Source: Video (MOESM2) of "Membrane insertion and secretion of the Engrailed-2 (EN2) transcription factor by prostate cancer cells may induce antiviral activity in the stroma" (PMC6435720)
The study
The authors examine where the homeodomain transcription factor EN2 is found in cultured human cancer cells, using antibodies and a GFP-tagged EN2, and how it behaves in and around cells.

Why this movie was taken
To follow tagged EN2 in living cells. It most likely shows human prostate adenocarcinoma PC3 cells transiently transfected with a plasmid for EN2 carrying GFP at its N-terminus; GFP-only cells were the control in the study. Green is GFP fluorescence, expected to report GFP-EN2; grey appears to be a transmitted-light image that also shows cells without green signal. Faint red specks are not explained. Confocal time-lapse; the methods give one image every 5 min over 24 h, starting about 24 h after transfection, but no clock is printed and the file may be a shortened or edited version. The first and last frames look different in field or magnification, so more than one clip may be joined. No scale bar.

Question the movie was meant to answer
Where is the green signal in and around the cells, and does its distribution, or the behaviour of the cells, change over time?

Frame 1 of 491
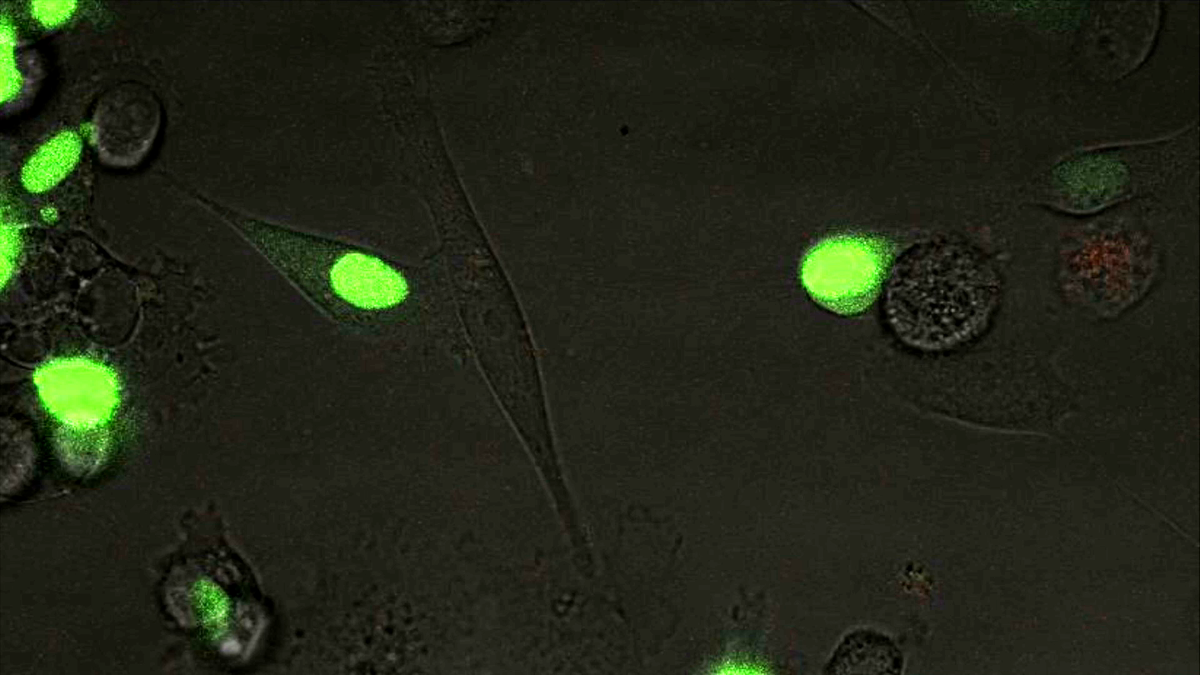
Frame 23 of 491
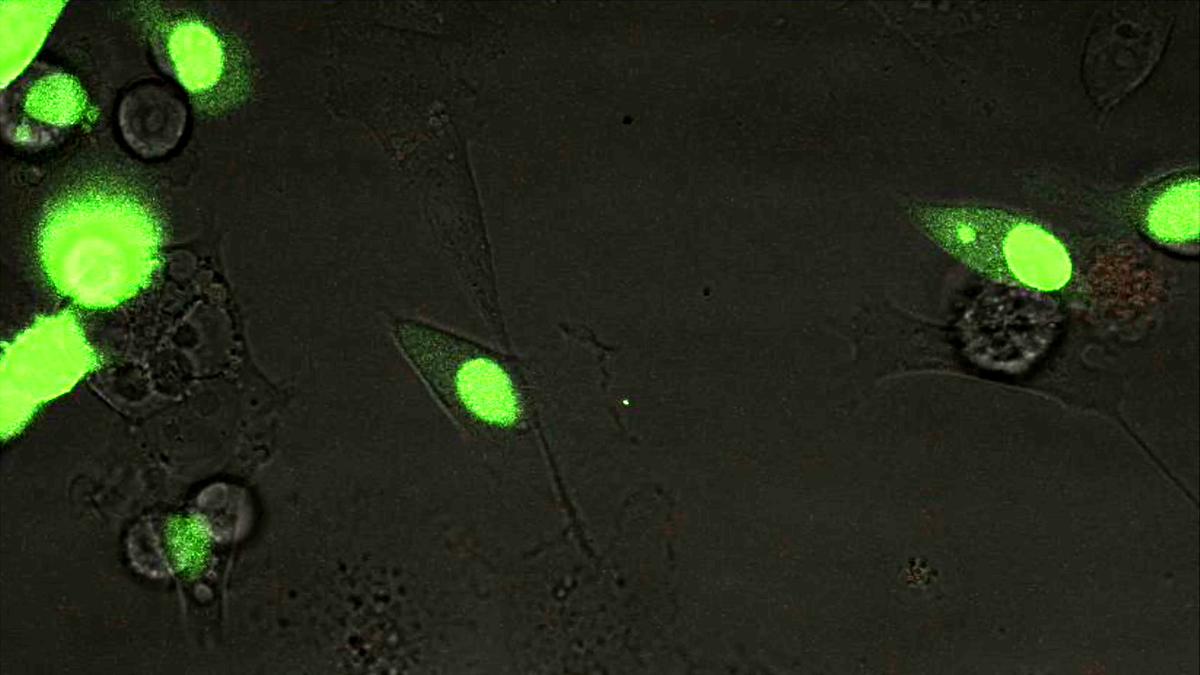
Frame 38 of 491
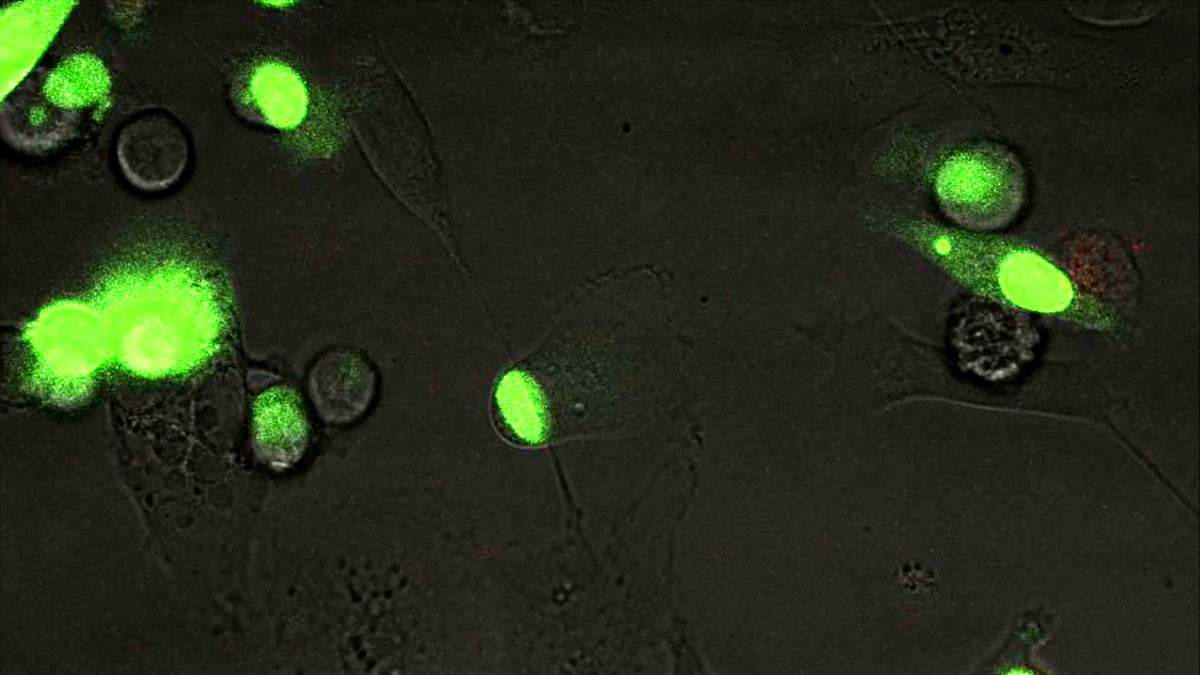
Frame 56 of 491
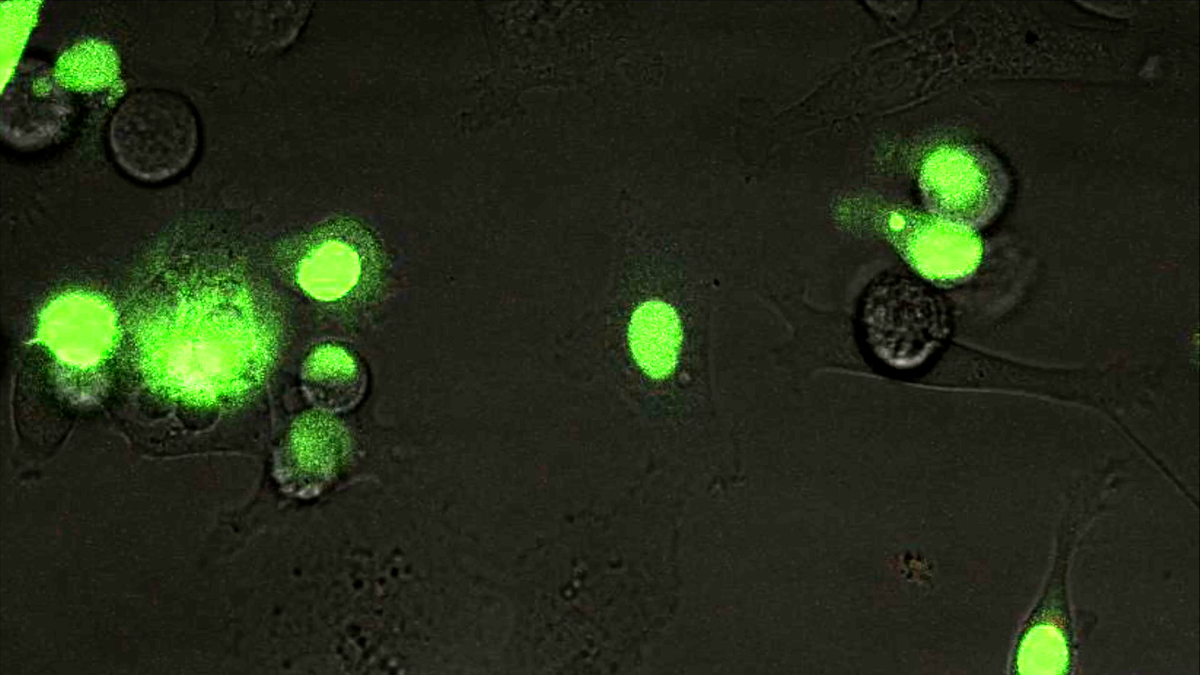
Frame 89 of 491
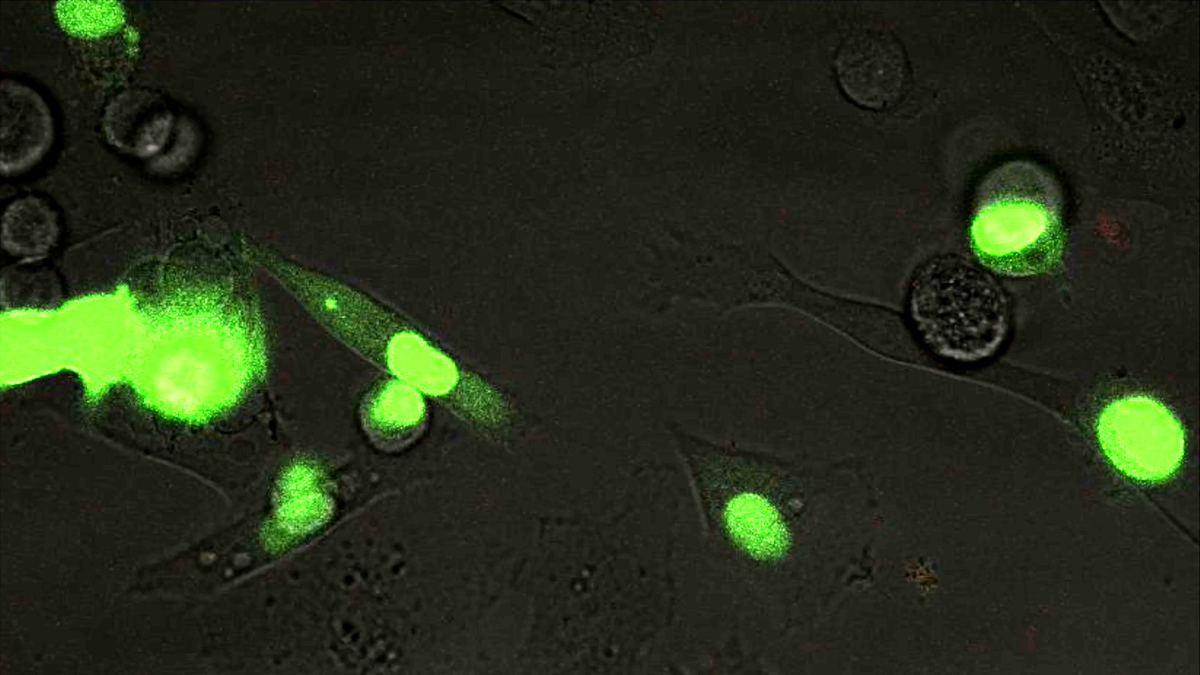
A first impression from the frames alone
A migrating cell's GFP-EN2 nucleus seems to dim gradually while other labelled nuclei stay saturated. Seen: the nucleus is evenly saturated at frames 1-28, but at 98-119 it is softer, speckled and below saturation, with labelled cytoplasm easy to see at 98. Other labelled nuclei in the same images stay saturated, so whole-field bleaching or a display change is a poor explanation. The notes report shape and polarity here but not this decline. Inference: possible causes are EN2 turnover exceeding synthesis, slow loss of nuclear retention, nuclear flattening or focus drift. This is the best continuous, isolated cell in which to look for slow redistribution.

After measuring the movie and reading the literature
A crawling cell's nucleus dims from one end
The green nucleus of one crawling prostate cancer cell really does get dimmer, but the fading starts at one end with a spreading soft edge, which suggests that the nucleus tilted or thinned within the microscope's thin focal slice, and the movie cannot show whether protein was also lost.

What cannot be decided comes first. Whether this cell lost GFP-EN2 needs a z-stack or a nuclear reference dye, and the file has neither; the paper's GFP-only movie is not supplied. Everything below concerns one cell.

The dimming is real. In the 40 distinct images of clip 1, the share of nuclear pixels at the display ceiling drops from 95% to 38% at frame 98 and 2-7% at the end, and integrated displayed green nearly halves. A rough noise-based correction suggests that the nucleus began only about 20% above the ceiling and fell 30-45%. Brighter neighbours could lose as much and still look full, so their saturation says little.

The fading begins one-sidedly. From about frames 74-86 the lower, south-east end softens while the upper edge stays crisp. If an unchanged slice simply faded, the early nucleus scaled down should match. Scaled to 0.57, 12 of 12 images from frames 41-74 give a south-east foot of 7 px or less; all 5 late images give 10-12, with the opposite edge at 3.5-4.5. Even blur fails too. So the nucleus is presented differently to the optical slice: tilted, thinned at one end, or shifted in height. The same cell shows that pose matters: near frame 38 the east side softened and the signal was low, then rose by a quarter within one distinct image.

That argument has a limit. Scaling the already soft-edged images of frames 77-86 gives 8.5-12 px, as seen late. The later fall therefore needs no further geometry, and the crisp end also dims, from about 300 to 215. Real loss on top of a tilt is possible.

Other causes fare worse. Transmitted-light floor texture is constant, against whole-field defocus. An initially dim group brightens, against general bleaching, but its cells overlap, so this is moderate evidence. Cytoplasmic green does not rise, so the cytoplasm visible at frame 98 is no sign of export, although engrailed-family export is known. In clip 2, 1 of 25 tracked nuclei dimmed with a growing outline, more like flattening.

The paper does not report this nucleus; it shows vesicles and rising fluorescence, and its supplement adds only a short legend. Nuclear location of tagged EN2 is known, as is the lack of one focal plane for moving cells.

Conclusion: dimming confirmed in one cell; a focal-slice change is the likeliest main cause (55%, inferred), real decline remains possible, and the movie is no evidence for slow EN2 redistribution.

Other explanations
(a) Real fall in nuclear GFP-EN2 (turnover, falling transient expression, bleaching of this cell) as a main part, probably on top of the one-sided change: about 30%. For: the crisp end dims, and the later fall (86-119) is compatible with plain scaling. Against: alone it does not give the one-sided edge that appears at 74-86. (b) Nuclear export to cytoplasm: about 3%. For: engrailed proteins can be exported. Against: cytoplasm does not rise, though dilution into a large thin cytoplasm could hide some. (c) Whole-field bleaching or gain change: about 5%. Against, but only moderately: an unsaturated lower-left group becomes brighter (ceiling fraction 0.0-0.06 to 0.89), but it contains overlapping rounded and flat cells, so identity and focus are uncertain; one cell stayed steady over 9 images at 38-65. (d) Whole-field focus drift: about 5%. Against: floor texture 5.2-6.5 throughout. The granule cluster is sharp at 2-113; its automatic position at 116-119 jumped, so those two values are not used. Fluorescent edges of other objects vary, 2-12 px, and several are soft early and late, so they do not settle it. (e) Nuclear flattening with dilution, no tilt: about 2%. It should enlarge the outline; this one shrinks. The clip-2 nucleus, area 1640 to 1880 px, fits it better.

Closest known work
Nearest opened: PMC7296936 (passages): tagged exogenous EN2 lies almost only in the nucleus of prostate cancer lines, as here; snapshots, no decline over time. PMC5943362 (opened, passages): states that cell motion in 3D and drift mean no single focal plane serves a whole time-lapse; same artefact class, but yeast and bright-field. PMC6435720 (opened): same movie; vesicles and total fluorescence, no nuclear fading. PMC9274163 (passages): homeoproteins are mainly nuclear but can be actively exported; relevant to the export rival. PMC3597265 and PMC5775383 (search openings only): transient fluorescent-protein expression. Left as new: only a single-cell instance, with no demonstrated biology.

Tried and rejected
Equal scaling of the early nucleus (fails in 12 of 12 control images) and even blur; but scaling from frames 77-86 is not rejected. Whole-field focus drift by transmitted light. Nucleus-to-cytoplasm transfer. Whole-field bleaching is only moderately rejected. Clip-2 tracks often break and clipped nuclei cannot show modest declines, so 1 of 25 is a rough rate. Searches on flattening, focus and transient expression gave no matching case.

